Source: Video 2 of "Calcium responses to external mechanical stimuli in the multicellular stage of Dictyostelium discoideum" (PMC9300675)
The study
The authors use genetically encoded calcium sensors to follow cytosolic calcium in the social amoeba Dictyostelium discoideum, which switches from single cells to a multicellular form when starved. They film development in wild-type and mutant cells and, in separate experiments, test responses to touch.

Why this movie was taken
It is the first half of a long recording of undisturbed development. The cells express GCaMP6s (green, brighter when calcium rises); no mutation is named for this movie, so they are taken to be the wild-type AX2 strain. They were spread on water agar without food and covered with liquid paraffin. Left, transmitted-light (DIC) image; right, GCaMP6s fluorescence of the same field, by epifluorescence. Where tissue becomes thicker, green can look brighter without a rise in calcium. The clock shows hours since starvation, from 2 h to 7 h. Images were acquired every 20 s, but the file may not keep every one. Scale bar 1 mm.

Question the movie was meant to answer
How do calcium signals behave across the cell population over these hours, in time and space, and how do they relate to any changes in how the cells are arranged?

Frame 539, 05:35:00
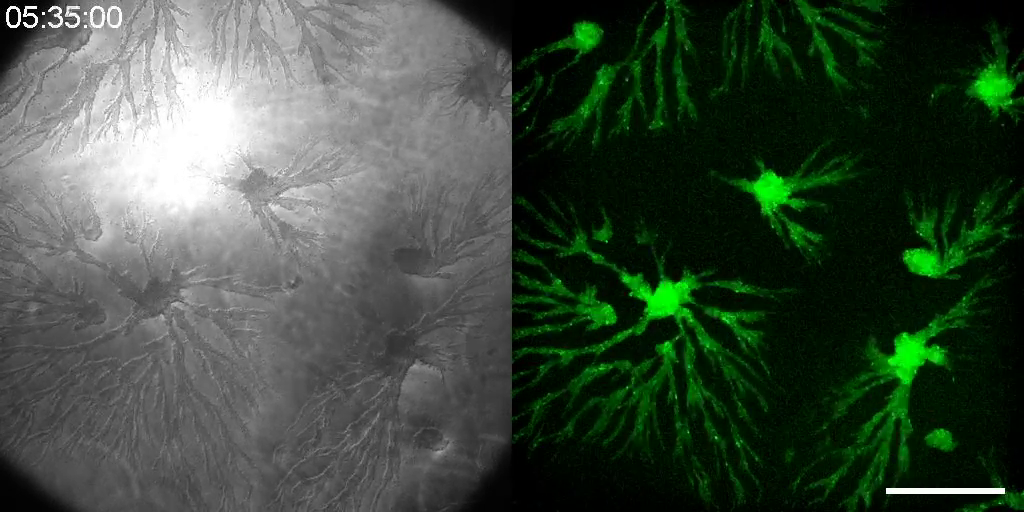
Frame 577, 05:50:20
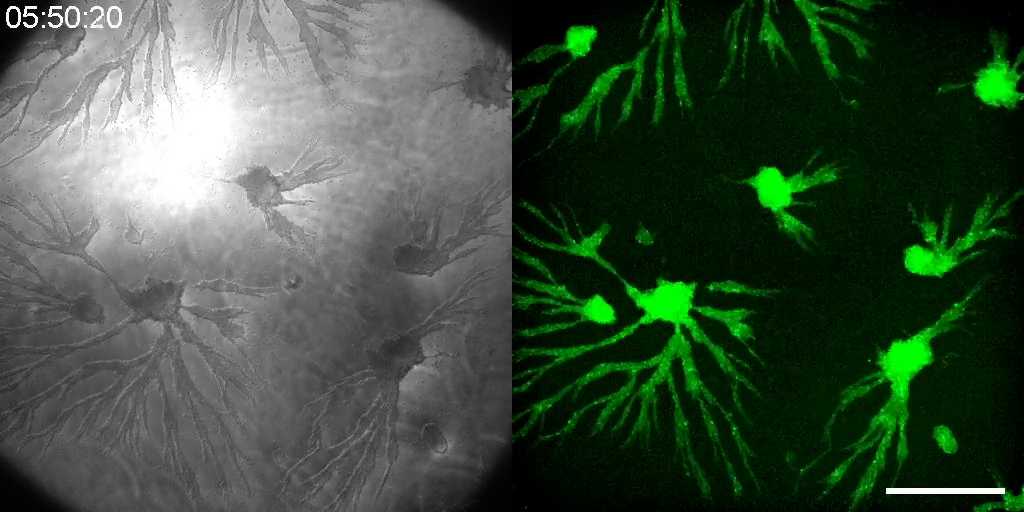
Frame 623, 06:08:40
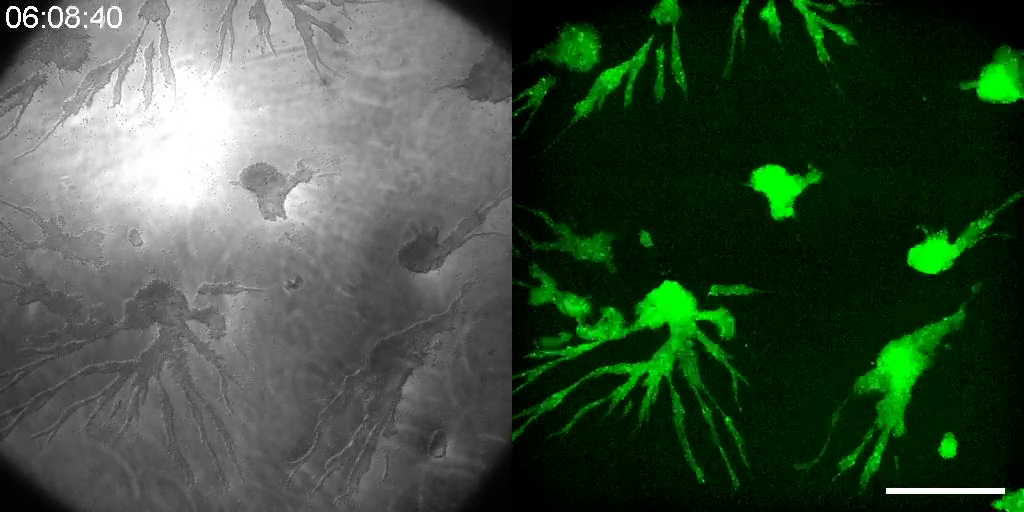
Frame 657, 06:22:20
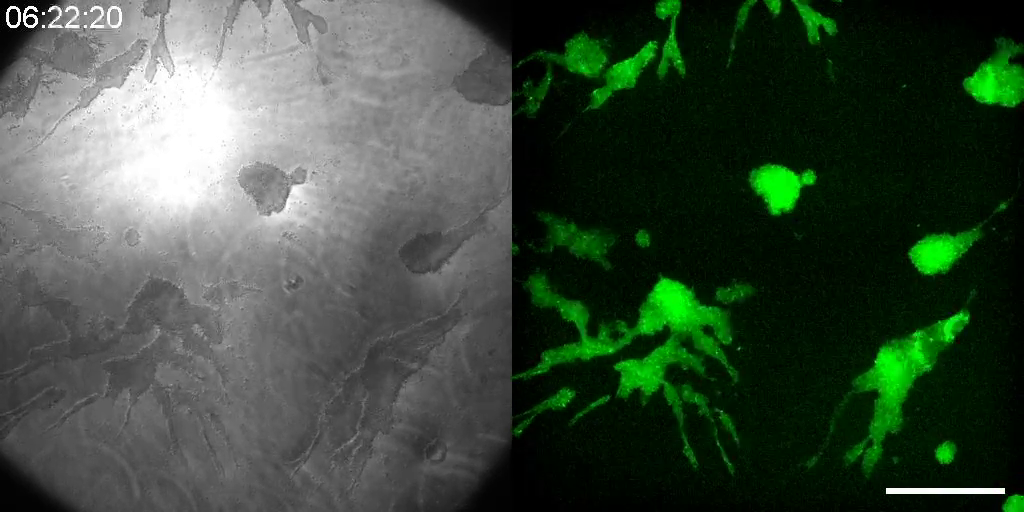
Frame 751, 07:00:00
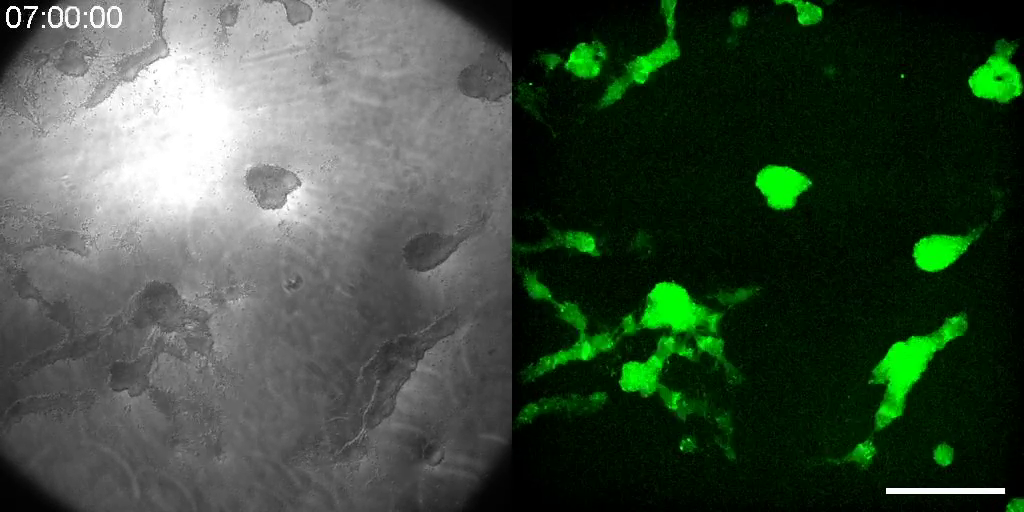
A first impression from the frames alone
Calcium waves in one arm run tip-to-body, fade, and later run body-to-tip. Seen (tracked in the notes): narrow waves start near the arm's tip from about 6:15 and run to the body at about 100 um per minute. They fade by about 6:33, and after about 6:48 waves run from body to tip. The bright spots near the arm's end at 6:22 and the banded body and tail at 6:51-7:00 are compatible. Established: in excitable relay the faster or earlier-firing source normally takes over. Inference: a pacemaker at the arm's end briefly controlled tissue that had been feeding the body, then lost control during the pause. If cells follow the waves, flow in the arm should reverse twice.

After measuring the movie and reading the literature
Calcium waves switch source in one aggregate arm
In one slime-mould aggregate, calcium waves ran for about 20 minutes from the end of a side arm into the centre and then, after signalling weakened in most of the field, ran outward from the centre instead.

What cannot be settled comes first: this is one arm of one aggregate, without a cAMP sensor, perturbation or second recording. Cause and mechanism are untested.

In aggregating Dictyostelium, waves normally leave the centre and travel outward along streams while cells crawl inward. Here one arm departs from that for about twenty minutes. At 5:45-5:50 waves run outward in the arm, seen at full rate in Movie 5, which registers to this aggregate. From about 5:50 arm directions are mixed. From about 6:09, five of five tracked fronts run from the arm's end into the body at 79-107 um per minute. The last leaves near 6:27, crosses the body and enters the tail by 6:38; travelling alone, it cannot be a sampling illusion (forward correlation 0.74, backward 0.00). Near 6:40 a ring appears in the body, and three of three tracked later arm fronts run outward, confirmed at full rate in Movie 6 (outward 0.75, inward -0.20). Its images also show one weak inward wave meeting the first outward wave near 6:47 and neither continuing.

The quiet interval is shared. Wave activity is lowest at 6:31-6:39 in eight of nine tissue regions, falls below 60% of its earlier value in six, and shows no dip in empty background. Six of seven regions outside this aggregate had already weakened while the arm was strongest; the top-left had not. So the likeliest account is that central signalling faded, the arm's end filled the gap, and a centre later restarted. A simple contest won by the faster source is less likely, but intervals before and after overlap. Whether the arm source was a pacemaker or a small rotating wave is open; later fronts are hooked.

Did cells follow? Arm texture moves bodyward, then away, then bodyward, as predicted. Three results speak against reading this as cause: inner-arm texture turned before the tracked inward fronts, DIC barely shows the middle phase, and one of five other arms moves outward similarly without a shown inward train.

The paper shows this aggregate before and after as early and late mound, with kymograph boxes below the body, and mentions neither change of source nor lull in the text and figures examined. The nearest opened work has competing centres in regenerating slugs. What is left as new is a single natural case in an undisturbed arm. No other arm repeated it (0 of 4). An independent full-rate recording with a calcium-insensitive nuclear marker would test both the lull and the flow.

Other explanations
1. Aliasing of a faster outward wave (<3% for the inward phase): the solitary last front has backward r=0.00. Full-rate frames exist here only for before and after, not for 6:09-6:31, so this rests on isolated fronts.
2. Focus, gain or thickness (<3% for the waves): these do not make 80-100 um/min bands. Brightness does change between 6:08 and 6:45; background noise does not dip. Part of the rms/level change could still come from tissue thickness.
3. Small rotating wave near the arm's end instead of a pacemaker (about 35%, compatible with the main account): fronts are hooked and broken at frames 655-667; they are straight at frames 639-647. No full rotation was counted.
4. Faster arm source simply outcompeted the body (about 20%): the arm's 2.4 min intervals at 6:20-6:25 fit; falling activity elsewhere and the later return without a faster body rhythm do not.
5. Lull from an outside disturbance rather than development (about 30%): near-synchrony of separate mounds fits both; one recording cannot separate them.

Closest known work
Nearest: PMC6478855 (opened at passages): waves normally spread outward from the centre along streams; in mechanically regenerating slugs several cAMP centres form and compete until one dominates. Same: competition of centres. Left as new: an arm's end driving its own undisturbed aggregate, followed by the reverse, 1 case, in calcium.
PMC6345914 (opened at passages): cAMP waves rotate in loose mounds (2.47 min), run top-to-bottom in tight mounds (4.70 min), then disappear. Same stages; no arm reversal or temporary lull in the passages read, but its Fig. 2 time course was not viewed, so a lull could be there.
PMC6408547 and PMC2699541 (abstract openings only): models of spontaneous centres and of spiral positions.
PMC9300675 (source, opened): same recording, not reported.

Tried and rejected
Aliasing and dropped frames. Movies 5, 6 and 8 as replicates: same recording. A clean two-step reversal: narrowed, because Movie 5 shows mixed directions from about 5:50. A longer period after the restart: intervals overlap. Other arms: 0 of 4 shows a clear inward train; top-left direction unclear. Flow repeated with a minimum filter and DIC: fluorescence agreed, DIC weak. An empty strip gave spurious r=0.34, so coarse-file correlations below about 0.35 are not used. The same whole-segment test gave outward r=0.47 at 6:44-6:47 in Movie 6, so the single late inward wave rests on the kymograph and image sequence only. Movie 3 not used for direction: decoded at every fifth frame.

